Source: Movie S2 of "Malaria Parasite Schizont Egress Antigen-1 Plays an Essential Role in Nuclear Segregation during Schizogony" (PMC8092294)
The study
The authors tag SEA1 in Plasmodium falciparum blood stages grown in human red blood cells, and disrupt its gene conditionally, to find out what the protein does. Earlier reports disagreed on whether it acts in egress (exit of daughter merozoites from the host red cell) or in division of parasite nuclei.

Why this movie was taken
It compares egress of highly synchronous mature schizonts of the SEA1-HA:loxP line. Left panel: DMSO (vehicle control, SEA1 present). Right panel: RAP (rapamycin, which activates DiCre recombinase to remove most of the SEA1 gene; given at ring stage earlier in the same cycle). The two panels are different fields of separately treated parasites. Greyscale transmitted light, apparently differential interference contrast, with no fluorescent marker. The printed clock runs from 00:00 to 39:45, apparently min:s. The frame interval is not stated. Scale bar 10 µm.

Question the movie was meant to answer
Do schizonts in the two conditions undergo egress, and how do its timing and appearance compare between them?

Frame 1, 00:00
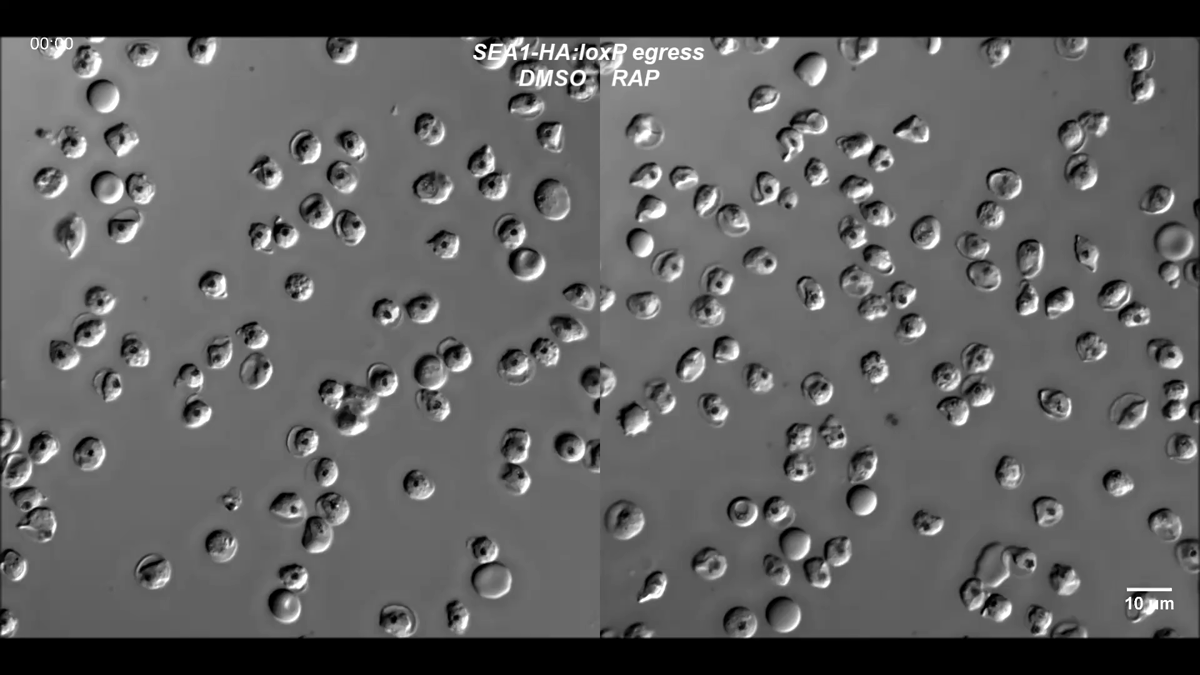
Each infected red cell here houses one late-stage *Plasmodium falciparum* schizont, which lies within a parasitophorous vacuole and is surrounded by remaining host cytoplasm and the red cell membrane. The compact dark spot in most parasites is haemozoin, the crystallised haem left from haemoglobin digestion. A few smooth, pigment-free cells are probably uninfected.

In a normal cycle, known from other work, repeated nuclear divisions end in segmentation into some 16 to 32 merozoites. The kinase PKG then triggers discharge of the protease SUB1 into the vacuole. The vacuole membrane breaks down first, and minutes later the red cell membrane ruptures and merozoites scatter to invade. If SEA1 is needed for egress itself, RAP schizonts should stall intact or rupture abnormally. If it acts in nuclear division, they might still rupture but release few or malformed merozoites.

At time zero both populations are still largely enclosed. Many schizonts sit to one side of their host cell, with a crescent of host cytoplasm or a loose fold of membrane beside them. One DMSO cell already has a lobed, mulberry-like interior, suggesting separated merozoites near release. RAP parasites also carry pigment and have reached schizont-like size, but without a DNA marker their nuclear content cannot be judged.

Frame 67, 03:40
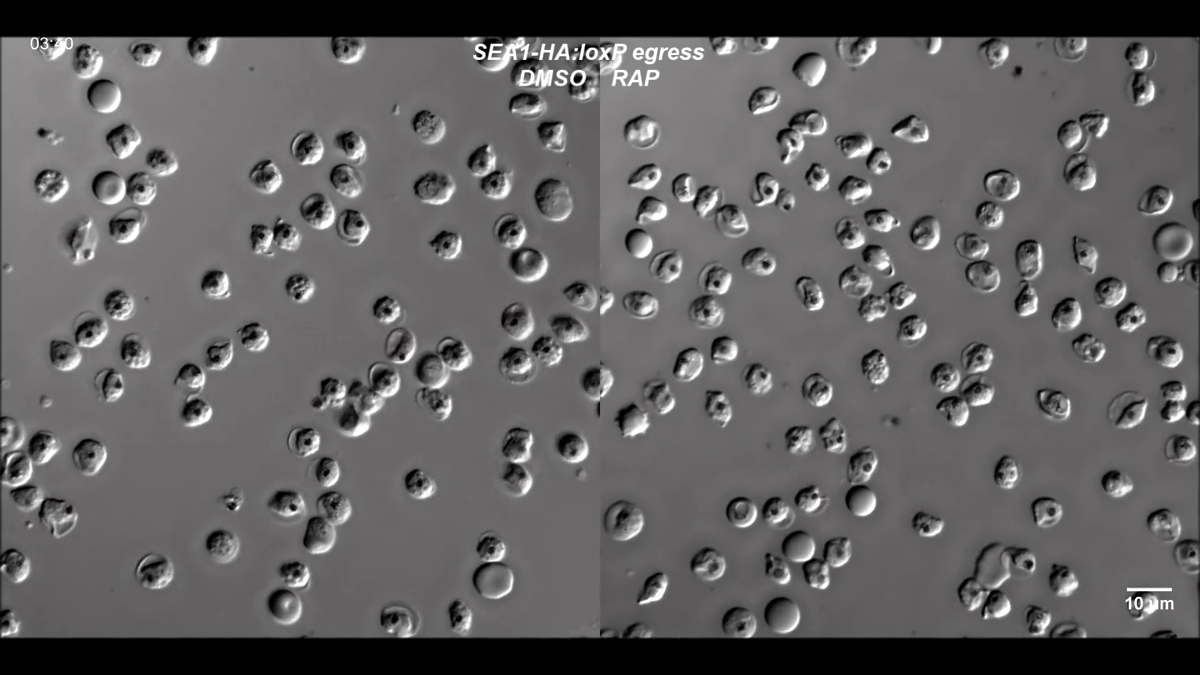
Most schizonts in both populations are still held inside their host cells, and I see no burst with scattering merozoites in either. The visible progress is preparatory and so far clearest with SEA1 present. One DMSO schizont, which began off-centre and angular, looks round within the first 20 s, and its contents become evenly lobed around the pigment; another also looks rounder and more granular. In other live-imaging work the vacuole rounds up without swelling minutes before egress, and its membrane ruptures only after that (PMC10325081, PMC11731718). Rounding is probably what these cells are doing, but the first one also shifts sideways as it changes, so a turn could contribute.

The DMSO cell that already looked mulberry-like remains intact, so this appearance does not by itself mean release is imminent. A few RAP parasites also turn or look rounder, while most keep their host-cell crescents and folds. Under four minutes is too short to call this a delay or block. Several cells change position, probably carried passively by the medium.

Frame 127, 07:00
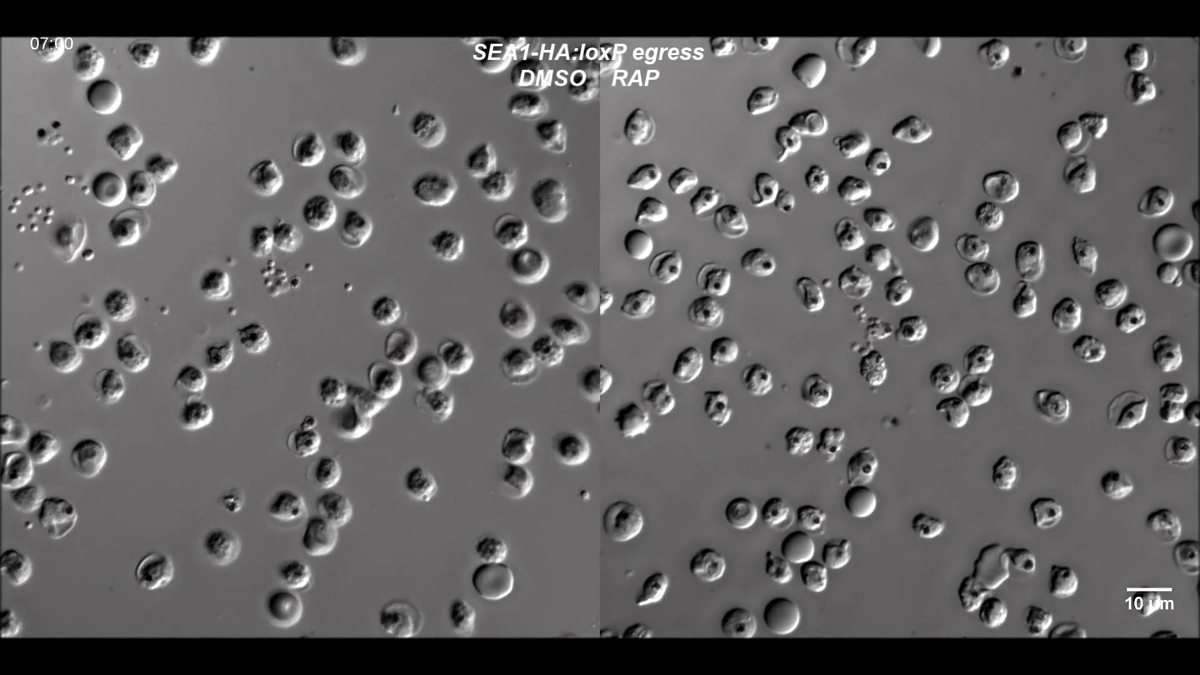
Egress is now completing in both populations. With SEA1 present, the two schizonts that were already lobed at 03:40 rupture within about two minutes. One tightens to a bumpy outline and is open by about 05:05. The other first swells, then shrinks by 05:20 until its outline fits closely around the merozoites, and spreads by 05:40. In other work the red cell membrane becomes leaky right after the vacuole ruptures, and SERA6 then cuts host spectrin to let it tear (PMC10325081); this tightening probably belongs to that stage. One brood scatters widely as many small, even, separate merozoites; the other stays partly clustered, with faint pieces of probable host membrane drifting off. A third DMSO schizont rounds up and becomes lobed by 06:35, so it may be next.

A RAP schizont also bursts, by about 05:35, so losing SEA1 does not absolutely block rupture. It leaves a short string of merozoites beside a granular lump several times a merozoite's width. That would fit parasite material never parcelled into merozoites, but one event cannot establish it. Most RAP parasites remain enclosed.

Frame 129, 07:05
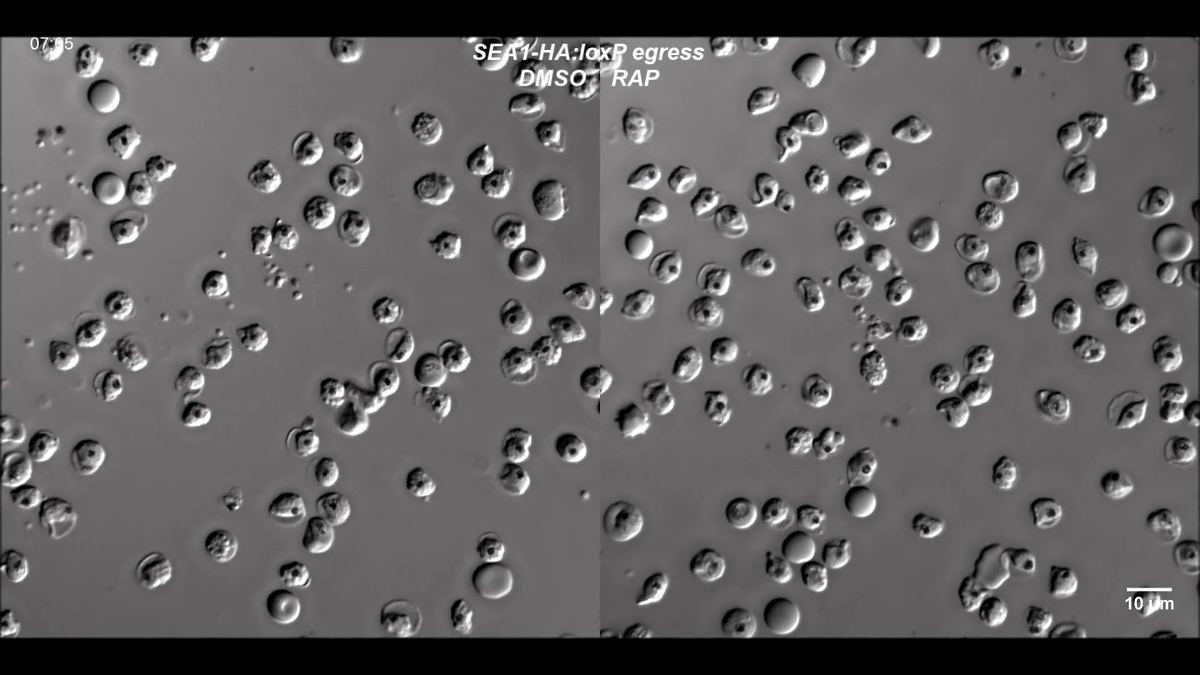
No schizont takes a new step toward egress in these five seconds, in either population. The DMSO parasites look abruptly different only because the focus shifted: every cell there changes at once, and the RAP cells stay as they were.

The new plane shows the DMSO schizonts better. Many have one compact haemozoin spot with bumpy contents around it, probably merozoites packed around the residual body, and several keep a crescent of host cell beside the parasite. A few rounded schizonts remain evenly lobed in this plane, so they are still good candidates to rupture next. The released merozoites blur as the schizonts sharpen, so they lie at a different height, probably settled on the glass.

One caution on earlier notes: some of the darker, more granular look of DMSO parasites at 07:00 came from focus, so it should not be read as a maturity difference from RAP.

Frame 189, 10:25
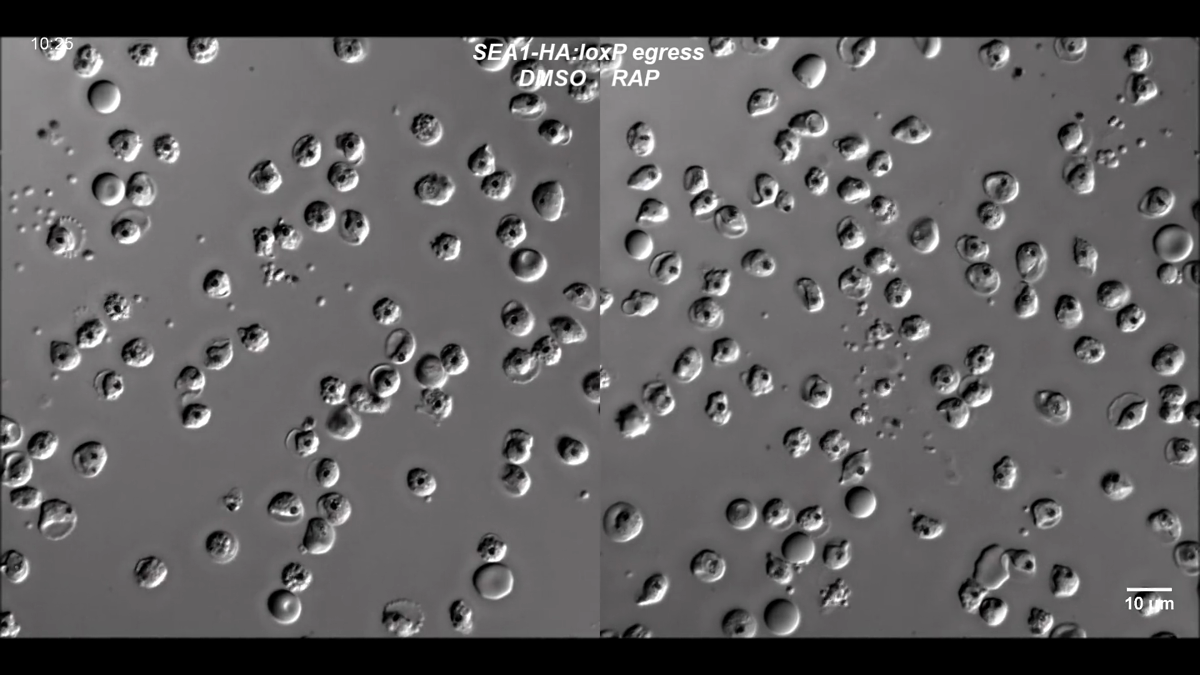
SEA1-depleted parasites are now the more active population. One RAP schizont opens by about 08:10, the lobed one beside the earlier burst by 08:45, a third by 09:50, and a fourth has just opened at about 10:05. In the first two, particles disperse within roughly half a minute, as if the host membrane and cytoskeleton fail abruptly. The exit machinery therefore works repeatedly without most of SEA1.

What comes out is uneven. The lobed RAP schizont sheds around ten ordinary merozoites but also two rounded bodies much larger than merozoites; the third leaves a ring of merozoites around another such body. This strengthens the earlier hint that some parasite material is not divided into merozoites. One brood scatters with only a small pigment remnant, so the outcome varies between cells.

In DMSO, the schizont that rounded first loses its smooth outline by about 09:50 and becomes a bumpy rosette around pigment, probably opened but not dispersed. The other rounded candidates wait. The host membranes of a few DMSO cells, and probably one RAP cell, become beaded around retained parasites. This might reflect host ion imbalance or early membrane vesiculation; neither is established.

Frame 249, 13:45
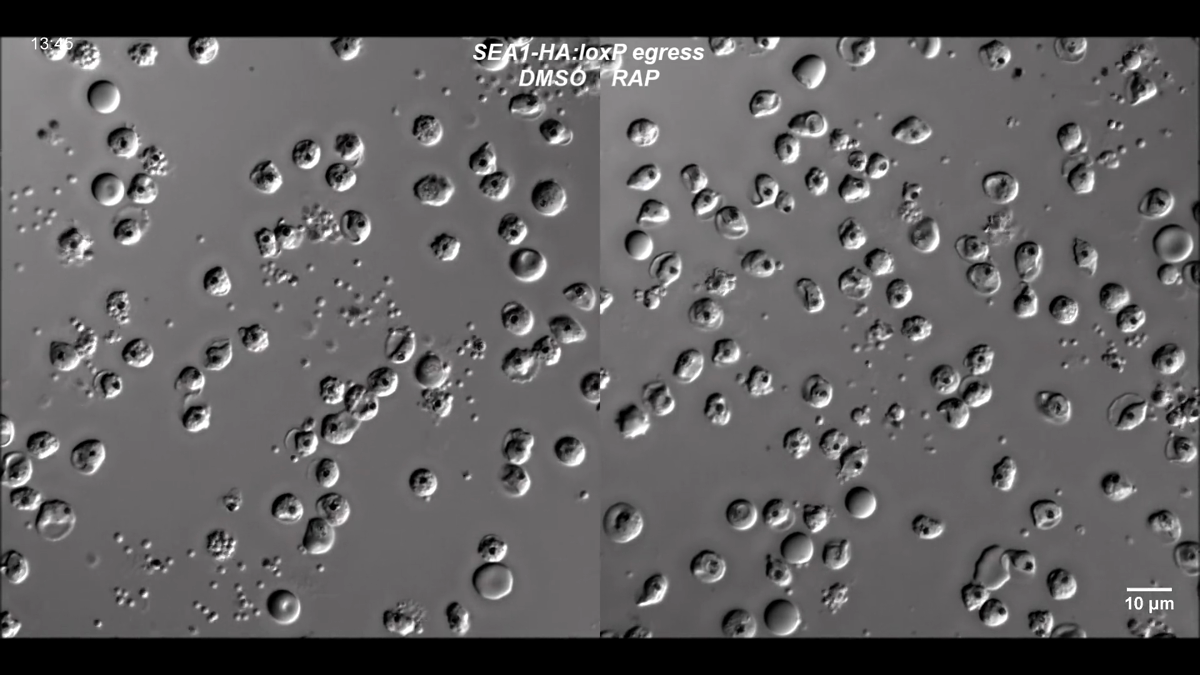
Egress now comes in a wave in both populations, with about six schizonts rupturing in each. With SEA1 present, several broods go from a tight cluster to dozens of separate, even merozoites spread over several cell widths within about 30 s. This abrupt release probably follows failure of the host cytoskeleton, but another DMSO brood opens by 12:20 and stays a tight rosette.

The beaded host membranes now look like part of egress in at least one DMSO cell: the beads give way to a smooth bleb, then the cell tears open by about 12:45 with membrane shreds nearby. The other, near free merozoites, crumples without scattering a brood. The DMSO cell that rounded at about 06:30 also bursts by 13:45, so rounding does precede rupture, after a variable wait.

RAP schizonts open at a similar pace, arguing against an egress block, but they leave bigger remains. One opens by 12:25 as a ring of merozoites around a smooth, rounded body and keeps only a few beside it by 13:20; another splits by 11:50 into two lumps. These look like enlarged residual bodies, cytoplasm not packaged into merozoites. In the same study's Hoechst-stained movie, an RAP schizont leaves a similar body that contains DNA, so nuclei are probably trapped in some of these too.

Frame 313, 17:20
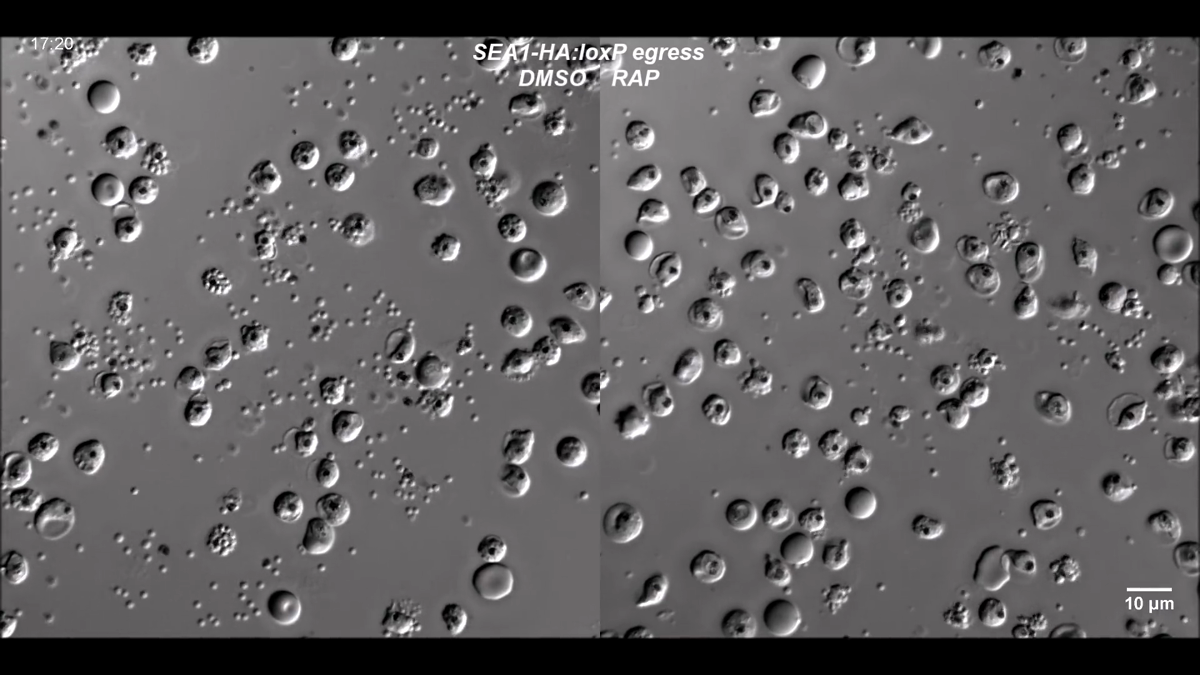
Egress continues at a similar pace in both populations, with at least eight schizonts rupturing in each, but the broods separate differently. With SEA1 present, several broods spread into many even, single merozoites. One schizont still intact at about 16:40 is replaced by loose merozoites by 17:20.

The final steps are quick. One DMSO schizont keeps its crescent of host cytoplasm to about 16:10, fills out and rounds by 16:40, and by 17:20 has loosening merozoites inside a faint, probably host-derived outline. Another goes from an off-centre, angular cell to a rosette of merozoites around pigment in about 40 s. Rounding can therefore be brief, and an off-centre schizont is not necessarily far from release. Some rounded DMSO cells still wait.

SEA1-depleted hosts also open, and their broods are incomplete. One that opens by about 16:20 scatters several merozoites away from a bright rounded body much larger than they are; others become lumpy clumps of unequal pieces around haemozoin. Two broods float out of focus as they open, so their remains cannot be judged. Host rupture works, while partition of the schizont into merozoites looks faulty. Faulty nuclear division or faulty budding could each cause that.

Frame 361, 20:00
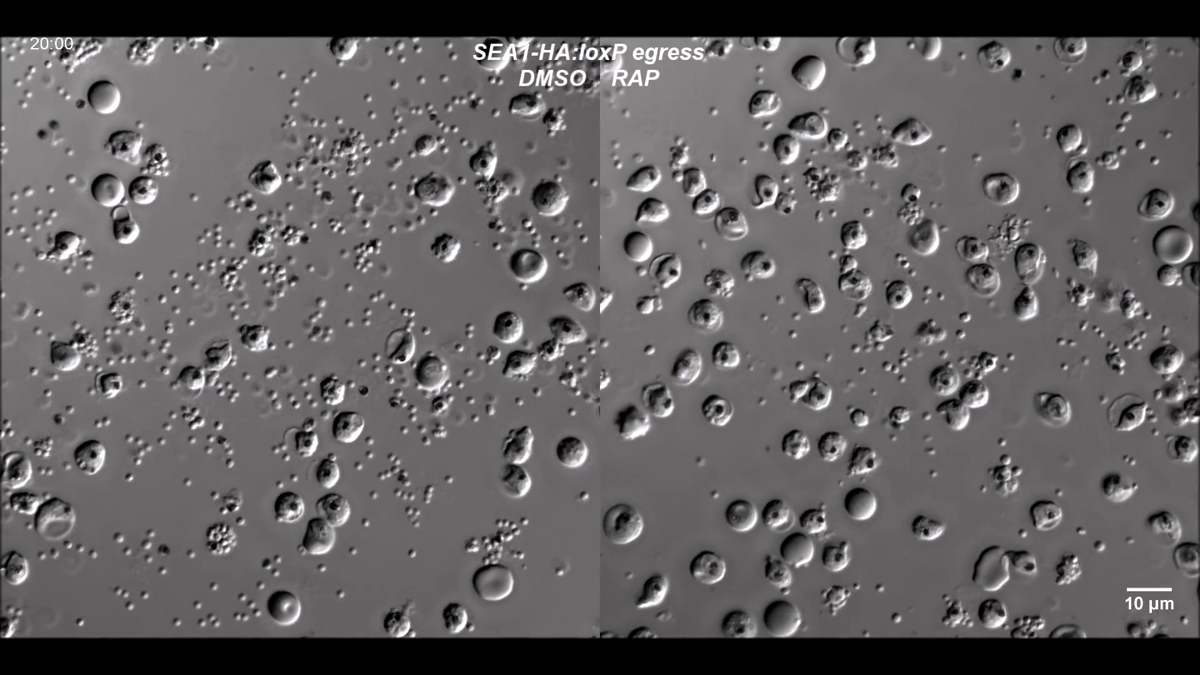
SEA1-expressing schizonts now lead the wave, with about twelve rupturing against about four after SEA1 depletion. One short window in two separate fields cannot establish a rate difference.

The DMSO brood held inside a faint outline at 17:20 stays there until about 18:05. By 18:10 the outline is gone and its merozoites are a loose cluster, supporting the idea that a last host-derived barrier had been holding them. Other rounded, lobed DMSO schizonts wait longer and then fail abruptly: one is intact at 19:05 and scattered by 19:20, another is intact at 19:30 and scattered by 19:45. Dispersal continues after opening, as the rosettes of 17:20 thin into separate merozoites. Not every DMSO brood separates, and one that opens at about 18:00 remains a loose cluster around its pigment.

In RAP, a rounded schizont opens by 18:40, and two neighbours open between 18:30 and 19:00 to form a shared large clump that persists at 20:00. Around older RAP bursts the loose merozoites have drifted off, but rounded bodies far larger than merozoites stay behind, some still carrying pigment. The persistent remains therefore look like unpartitioned parasite cytoplasm as much as merozoites that fail to let go.

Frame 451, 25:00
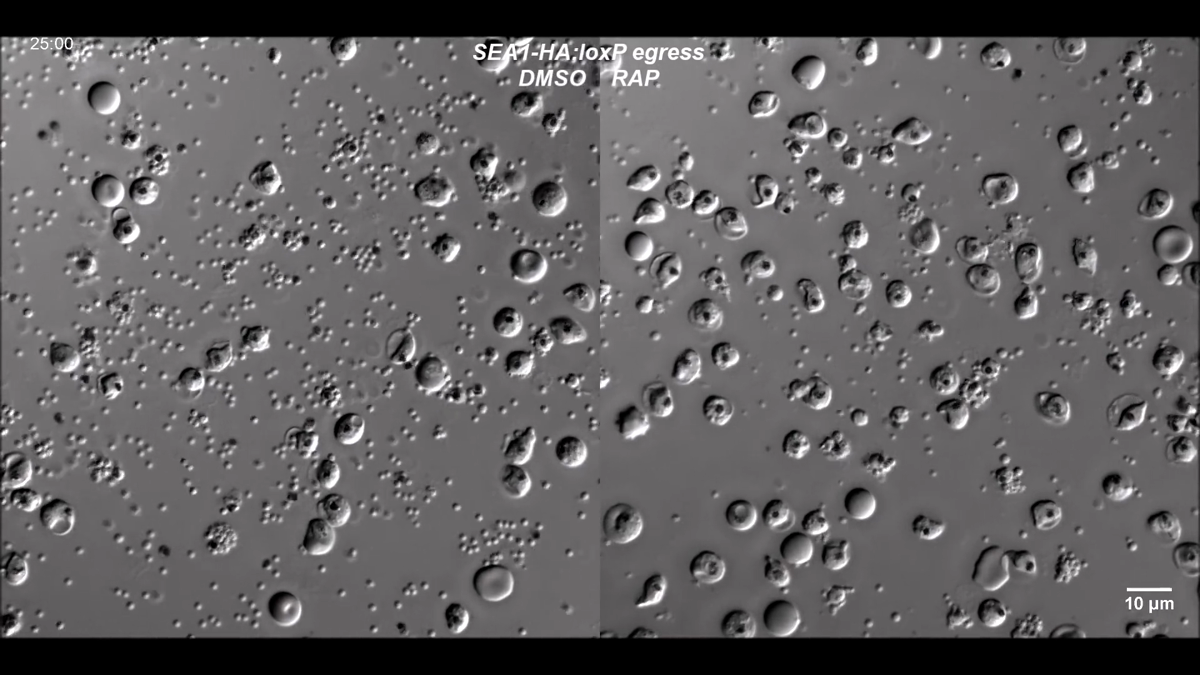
SEA1-expressing schizonts keep completing egress, with about six rupturing in five minutes. SEA1-depleted schizonts also open, about four that I can follow.

The DMSO broods show how variable the last wait is. One lobed schizont becomes a loose cluster by 21:15, while a rounded one stays intact to about 22:05, opens by 22:25 and has largely scattered by 23:20. Another holds visibly separate lobes, probably merozoites, beside its pigment until about 22:45 and ruptures by 23:05. Merozoite separation can therefore be finished minutes before the host gives way, so the timing of rupture is probably set by failure of the host barrier rather than by segmentation.

The newly opened RAP broods remain bumpy clumps near pigment. The large clump of 20:00 sheds its loose particles, but a compact granular knot remains. Many earlier RAP bursts have come down to the same end point: a rounded body roughly 3 to 4.5 µm across, often pigmented, with few or no merozoites attached, beside free merozoites of about 1.5 to 2 µm. These are probably enlarged residual bodies. Many RAP schizonts remain enclosed, which might reflect uneven maturity or failed development as readily as an egress defect.

